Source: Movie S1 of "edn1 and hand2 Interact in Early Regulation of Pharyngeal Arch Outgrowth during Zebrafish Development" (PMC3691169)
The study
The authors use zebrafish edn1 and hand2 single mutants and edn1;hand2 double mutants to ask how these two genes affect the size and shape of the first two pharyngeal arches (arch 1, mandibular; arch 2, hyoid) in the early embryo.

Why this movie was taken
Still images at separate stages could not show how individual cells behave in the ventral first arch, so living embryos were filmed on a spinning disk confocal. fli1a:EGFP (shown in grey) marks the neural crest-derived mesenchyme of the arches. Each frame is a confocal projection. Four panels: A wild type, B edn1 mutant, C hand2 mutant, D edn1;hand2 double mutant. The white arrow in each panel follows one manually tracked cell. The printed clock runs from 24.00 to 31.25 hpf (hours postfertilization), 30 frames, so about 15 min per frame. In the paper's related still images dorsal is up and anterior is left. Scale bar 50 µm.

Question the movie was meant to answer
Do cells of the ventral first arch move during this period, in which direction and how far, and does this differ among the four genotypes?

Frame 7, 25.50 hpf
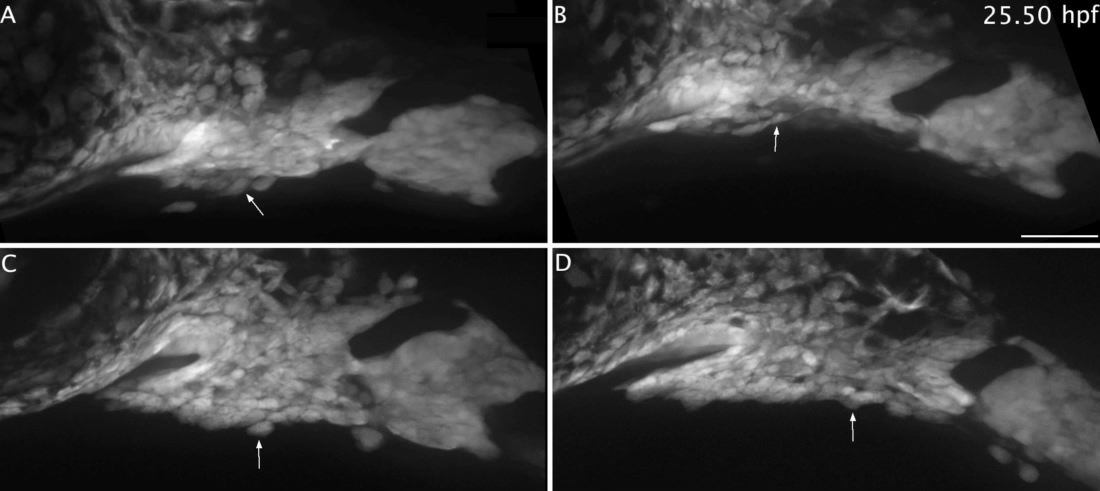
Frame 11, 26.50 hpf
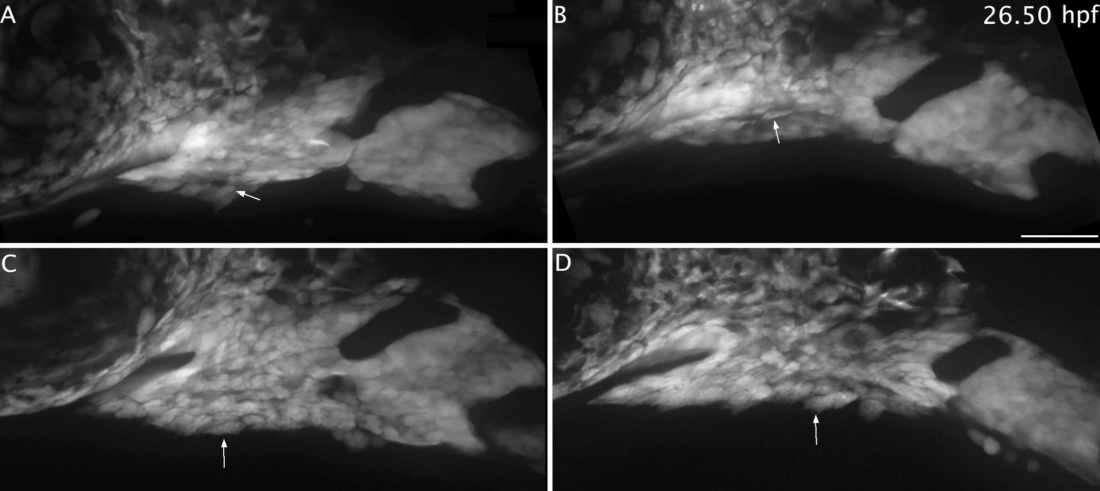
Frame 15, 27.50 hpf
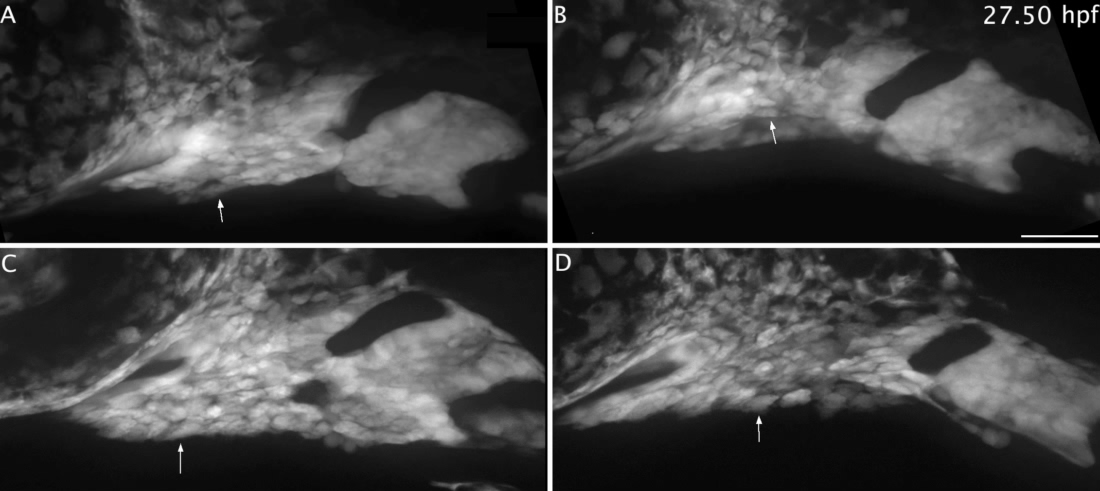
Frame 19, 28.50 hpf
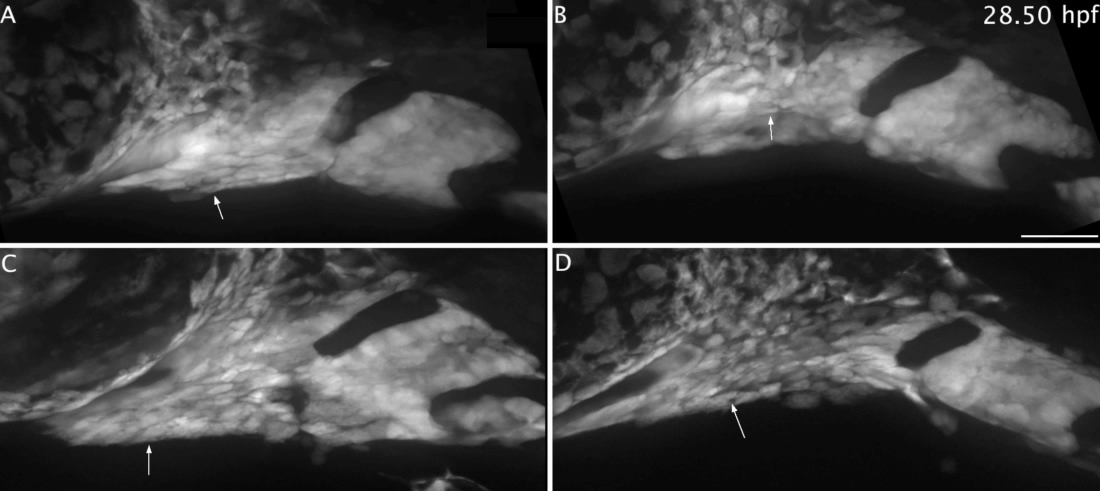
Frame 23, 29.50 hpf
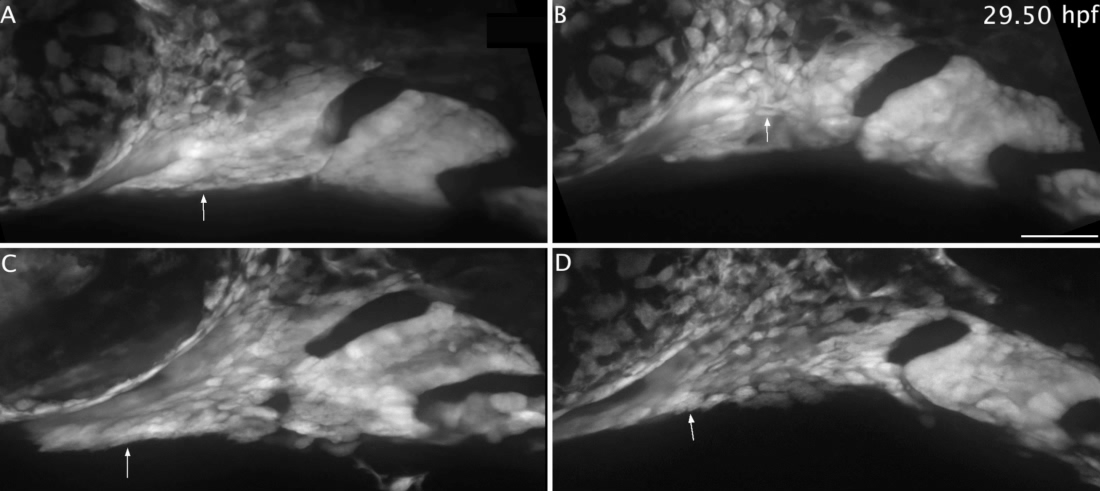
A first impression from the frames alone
Edn1 loss and edn1;hand2 loss shift ventral travel in opposite directions, although edn1 loss should lower hand2. Seen: the edn1 cell travels only about 30 µm and nearly stops after 25.50 hpf, below wild type, while the double-mutant cell travels farthest. Known from other work: Edn1 signalling is needed for much arch hand2 expression, so a simple linear pathway predicts that edn1 should resemble hand2. Inference: either residual, early or Bmp-driven hand2 still restrains cells in the edn1 mutant, or Edn1 promotes movement by a separate route that matters only while hand2 is present.

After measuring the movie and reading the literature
Edn1 mutant jaw cells barely advance; double mutants do
In the one edn1 mutant filmed the marked lower-jaw precursor cell stops early, while the one edn1;hand2 cell slides far forward, but the authors already group edn1 with wild type and the double with hand2 and already propose leftover hand2 as the reason, and the edn1 cell's smaller total travel largely reflects where in the arch it started.

The movie has one marked cell in one embryo per genotype, and shows no hand2. No replicate exists, so a genotype effect cannot be tested here.

Within that limit the reader's numbers are right. The edn1 cell ends 30 µm from its start, moving only 6 µm forward after 25.50 hpf; wild type moves 50, hand2 130 and the double mutant 168 µm. All four cells go forward, so 'opposite directions' means only either side of wild type.

The edn1 shortfall in total travel is largely where the cell started. It began 102 µm ahead of the junction with the second arch, wild type 84 µm (junction placed by eye), and in both embryos tissue farther forward moves less. Ventral-margin patches matched for this distance travel 30 µm in wild type and 28 µm in edn1; nearer the junction edn1 moves more (64 against 48), in between less (34 against 43). There is no consistent deficit across the three zones. Also, new ventral tissue appears below the edn1 cell from frame 7, so it stops being a margin cell.

Some measurements go the other way. In that matched front zone, edn1 tissue moves 9 µm after frame 7 against 23 µm in wild type, so the early stop is not peculiar to the marked cell. Measured against the second arch, which itself moves forward, the edn1 cell lags wild type. The tracker also understates the fastest cell and overstates the edn1 cell. A local, late slowing in this embryo remains possible.

What is secure is the split into slow (wild type, edn1) and fast (hand2, double), in all three zones (28-64 against 108-120 µm; one hand2 zone has a single accepted track). It survives subtracting second-arch movement. The double travels no farther than hand2 consistently. Thus edn1 loss alone does not release the movement, while hand2 loss does so with or without edn1. If Edn1 were the only activator of hand2, this would not be expected; leftover hand2 would explain it. That cause is inference.

The source paper already says this. It names the two classes, plots the same tracks, draws hand2 acting independently of edn1, and proposes that residual hand2-expressing cells suffice, citing BMP induction without edn1. Its fixed embryos, at least 23 per group, agree (images). PMC4109847 independently describes ventral Hand2 domains as no longer dependent on Edn1.

Only the late local edn1 slowing is uncommented; the 32 hpf shape means lean the same way, but the authors detect no edn1-dependent difference. I give an accelerating role for Edn1 7%. Landmark-matched replicates would decide.

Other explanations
1) The edn1 cell's smaller total travel comes from start position (102 vs 84 µm ahead of the junction). For: at matched positions wild type and edn1 totals are -30 and -28 µm. Against: the lag relative to arch 2, and less late movement in the matched zone (-9 vs -23 µm). About 65% as the main cause of the total shortfall.
2) A real but local or later slowing in the anterior ventral arch of edn1, perhaps from the smaller ventral arch. For: the late movement just given; lower ventral proliferation and DV length in edn1; mean PC2 at 32 hpf slightly above wild type. Against: edn1 is ahead of wild type near the junction (-64 vs -48); authors detect no edn1-dependent difference; one embryo. About 25%.
3) Edn1 promotes movement by a separate route that matters only while hand2 is present. For: the arrow ordering and item 2. Against: no consistent edn1 deficit across 3 zones, and a simpler account exists. About 6%.
4) Embryo drift or rotation makes the two-class split. For: arch 2 moves in all four panels. Against: the split survives subtraction of arch 2. About 3%.

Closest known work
PMC3691169 (the source, opened) is nearest: same tracks, same grouping, same residual-hand2/BMP explanation. Left as new: only the uncommented, late, local edn1 slowing, in one embryo. PMC4109847 (opened, hand2 passages only): ventral domains, particularly Hand2, become Bmp-dependent and no longer depend on Edn1; dntcf3 embryos with residual hand2 at the arch 1-2 boundary resemble Bmp and Edn1 signalling mutants; gene expression, and the passages read contain no arch cell movement. PMC3605343, PMC5120840, PMC4825933, PMC5739505: search openings only, not opened; related patterning or jaw morphogenesis.

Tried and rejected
Arrow distances alone: start points differ. Patch tracks at matched panel pixels: about 38 µm each for wild type and edn1, about 113 µm each for hand2 and double by my averaging, but poorly landmark-matched, so replaced by a check. Arch 2 as reference: keeps the two classes, but arch 2 itself moves. Kymographs and regional flow: no consistent wild type/edn1 ordering. Seven literature searches: no other paper on this movement found.

